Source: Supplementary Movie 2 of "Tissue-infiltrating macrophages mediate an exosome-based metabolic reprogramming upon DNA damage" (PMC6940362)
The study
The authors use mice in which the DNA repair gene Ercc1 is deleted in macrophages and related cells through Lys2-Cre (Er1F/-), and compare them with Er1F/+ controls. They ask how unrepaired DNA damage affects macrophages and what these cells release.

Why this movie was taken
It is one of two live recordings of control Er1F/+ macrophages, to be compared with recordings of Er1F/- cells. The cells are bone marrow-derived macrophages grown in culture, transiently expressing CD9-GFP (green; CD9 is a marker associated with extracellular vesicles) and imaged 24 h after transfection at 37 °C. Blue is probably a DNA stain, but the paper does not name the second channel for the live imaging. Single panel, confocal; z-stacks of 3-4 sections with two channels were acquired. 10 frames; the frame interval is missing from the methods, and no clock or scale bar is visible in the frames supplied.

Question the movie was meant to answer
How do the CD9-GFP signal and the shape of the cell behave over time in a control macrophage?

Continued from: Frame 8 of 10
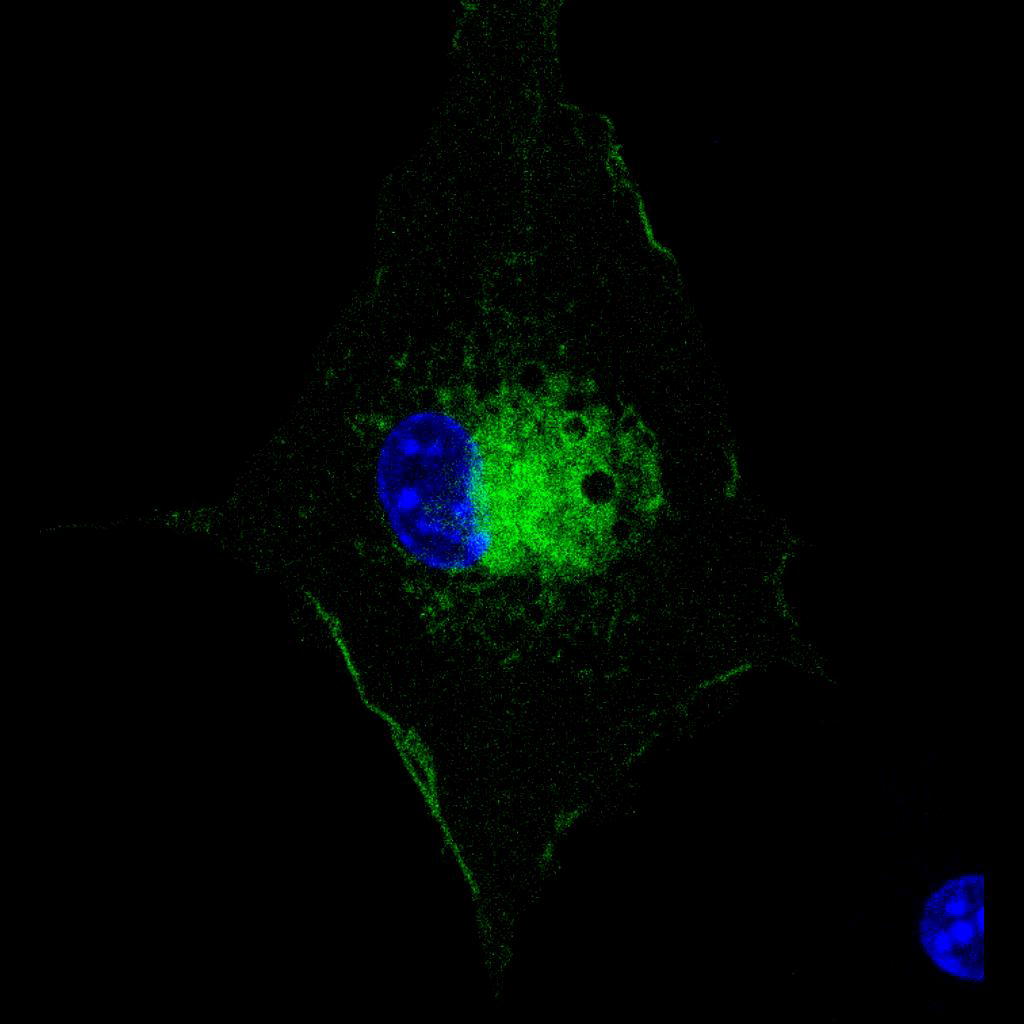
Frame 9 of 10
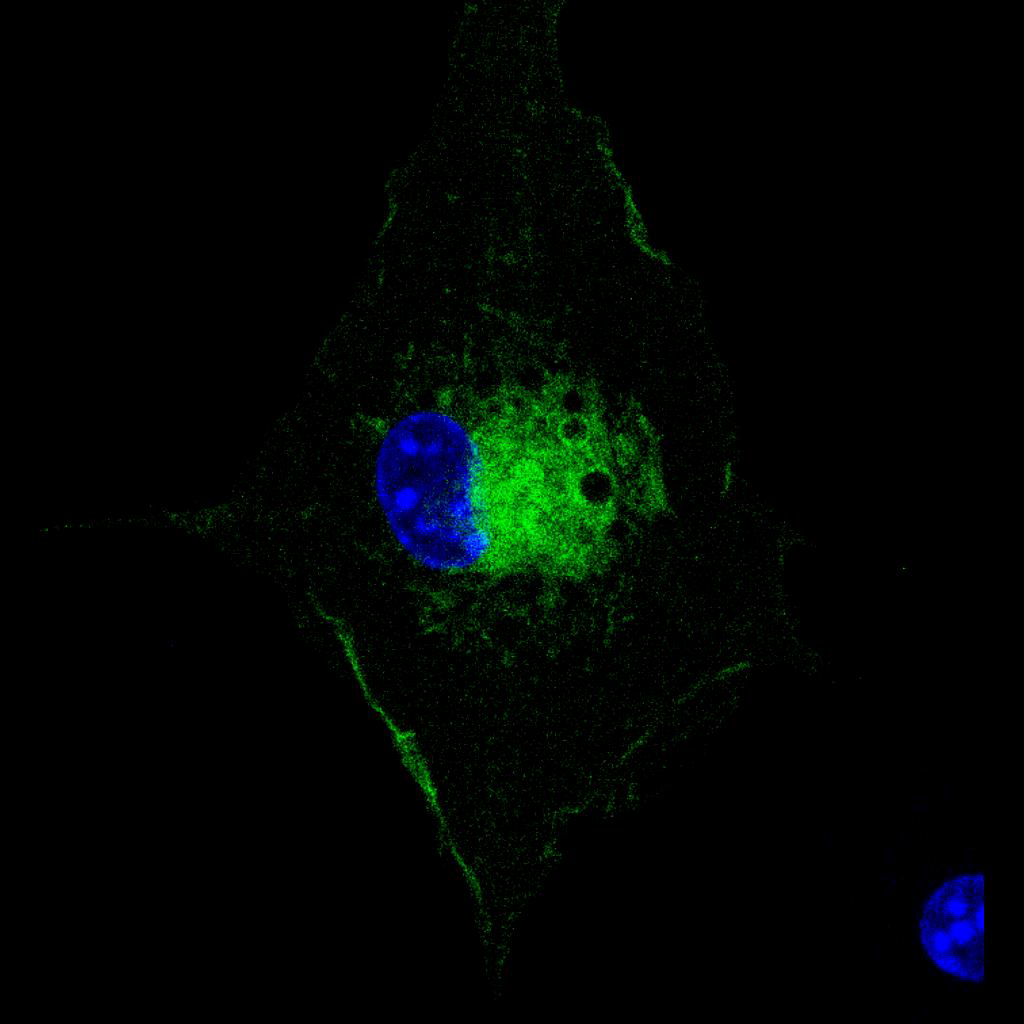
The macrophage is probably pushing out thin membrane at two stretches of its right side, while the central CD9 store stays beside the nucleus. Along the lower right, the CD9 line that marked the edge now lies partly inside it, with a broader skirt of faint CD9 and short ragged folds beyond. The flank below the upper right fold also moves outward, while the fold-bearing margin above it draws inward. Local lamellipodial spreading beside local retraction, typically driven by actin in macrophages, fits this pattern; a focus shift alone is less likely, because the interior sheet is no brighter and the rest of the outline does not expand.

On the lower left, the flap's slits have closed into one thick band, supporting a ruffle settling against the edge rather than forming a macropinosome. A smaller fold thickens the upper right margin, and CD9 outlines the upper left margin again, so edge activity shifts from place to place.

Inside, the mesh beyond the largest vacuole is more clearly separated from the main pool and ends in a pointed corner. The middle vacuole keeps its CD9 rim. A tiny speck outside the cell cannot be traced to release.

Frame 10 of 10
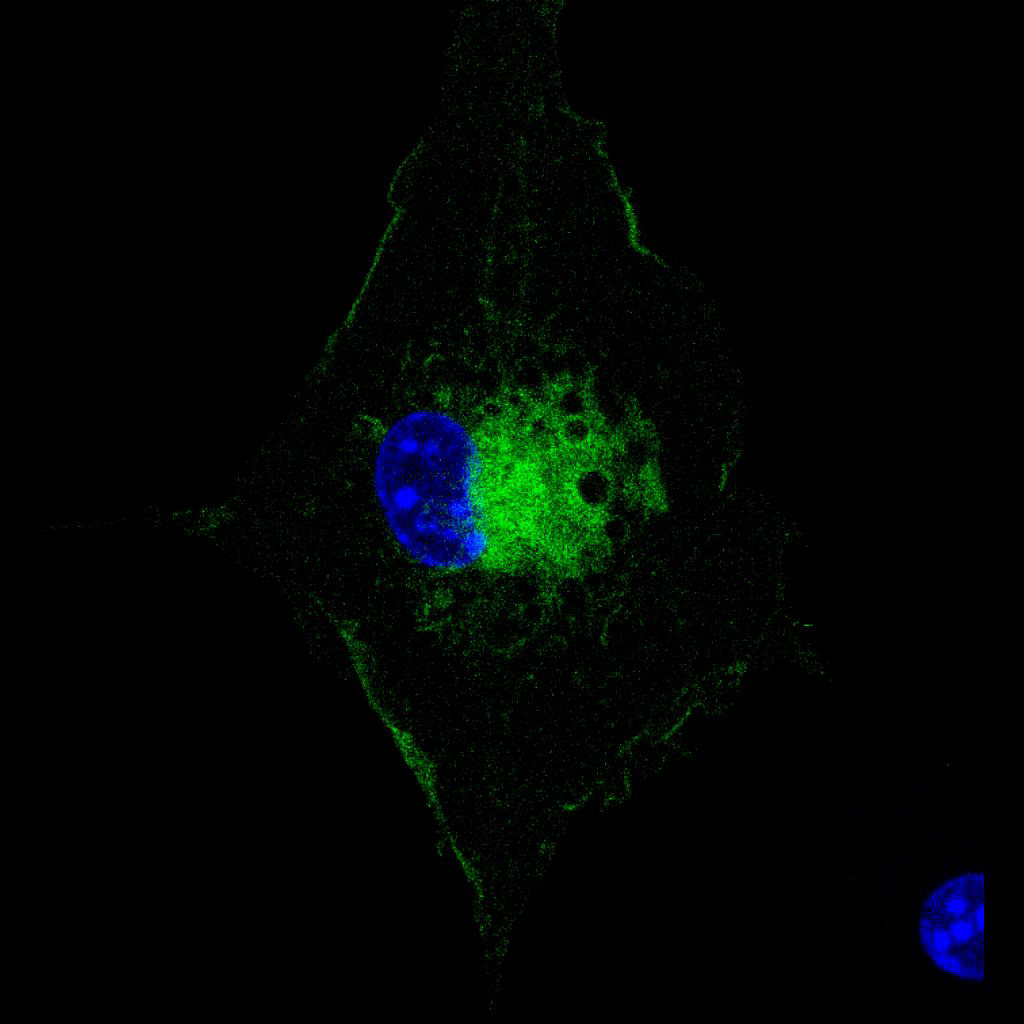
The macrophage ends the recording still spread, moving its edge locally and holding its main CD9 store beside an intact nucleus. Along the lower right side, the inner CD9 line has broken into several jagged folds; the middle of that margin holds the ground gained in frame 9, while the part below draws back. The skirt has therefore stopped advancing as one front and is ruffling. The flank below the upper right fold keeps bulging outward, by about a fifth of a nuclear diameter since frame 7, and the fold itself has thinned as its margin draws farther inward. The concavity near the right-hand corner persists. CD9 now outlines a long stretch of the upper left margin, through edge activity or tilt into focus.

Inside, the mesh beyond the largest vacuole has filled in, with a dense patch at its pointed corner, and reconnects with the main pool. A smaller vacuole nearby is clearer, but may simply be better in focus.

A short streak near the right-hand corner could be a retraction fibre or a vesicle. Across ten frames, this control cell rearranges CD9 without visible export, although single exosomes would probably escape detection here.

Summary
This macrophage combines a stable centre with restless outer membranes. From frame 1 to frame 10, its main CD9 store stays against the flattened side of an intact nucleus, probably where Golgi and recycling endosomes gather. Tubules and rods around the store bend, cluster and disappear between frames, as expected of carriers moving on microtubules, though their direction is unclear. A broad CD9-rich lobe forms beyond the largest vacuole in frame 4, opens into a band by frames 7–8 and fills in again by frame 10.

At the surface, activity shifts from place to place. The lower left edge widens into a flap in frame 6, shows a double border in frames 7–8, and becomes a thick band in frames 9–10, suggesting a ruffle that settled back. The edge near the right corner retreats gradually and stays concave to the end. The lower right edge creeps outward and develops jagged folds in frames 9–10, while the upper right flank bulges out in frames 8–10 just below a margin that draws in. These gains and losses balance: once the outline is fully visible, from frame 4, the spread area varies by only about 1%. The frame interval is unknown, so none of these changes can be given a speed.

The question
The movie answers the question partly. In this control macrophage, CD9-GFP stays mostly beside the nucleus while outer membranes rearrange, as frames 1, 3, 6, 8 and 10 show. Cell shape changes only locally: edges ruffle, bulge or retract by up to about a quarter of a nuclear diameter, without rounding, collapse or net migration. That fits the authors' description of control cells as sedentary.

No CD9 structure is seen leaving the cell. The specks outside it in frames 3 and 9 and the streak in frame 10 cannot be traced to release, and single exosomes would probably be undetected. The store dims by about 14%, but bleaching or focus drift could do this without export. One cell, uncertain focus and no Er1F/- cell here prevent any conclusion about the effect of DNA damage.

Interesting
1. Diffuse CD9 across the thin periphery rises mainly between frames 1 and 5, with the largest step at frame 3, then nearly levels off, while distinct tubules near the nucleus become fewer. In HeLa cells, newly made CD9 passes the Golgi and ends mainly at the plasma membrane (PMC8289845), so delivery is possible. Focus drift is more likely: the rise came before the store dimmed appreciably, and the visible CD9 area also grows in the other control recording and in one Er1F/- recording. Confidence in redistribution is low. Full-depth stacks with a separate membrane dye, or pulse-release of CD9, would separate these.

2. The largest vacuole keeps nearly the same size and place throughout, while smaller ones become clearer. It could be a long-lived endosome or a lipid droplet. Its persistence is clear, its identity unknown; fluid dextran, LAMP1 and a lipid dye would distinguish these.

3. The lower left flap stays at one stretch of edge in frames 6–10 without visibly closing. Other work on macrophages shows that some ruffles recede, and that blocking PI3K prevents macropinosome sealing but not ruffling (PMC8355319), so low local PI3K activity could explain a ruffle that never seals; local adhesions or actin may hold it in place. I am fairly confident of the fold, not of its cause. Imaging a PI3K-product probe with dextran would test the first idea; actin and paxillin imaging with Rac or Arp2/3 inhibition would test the second.

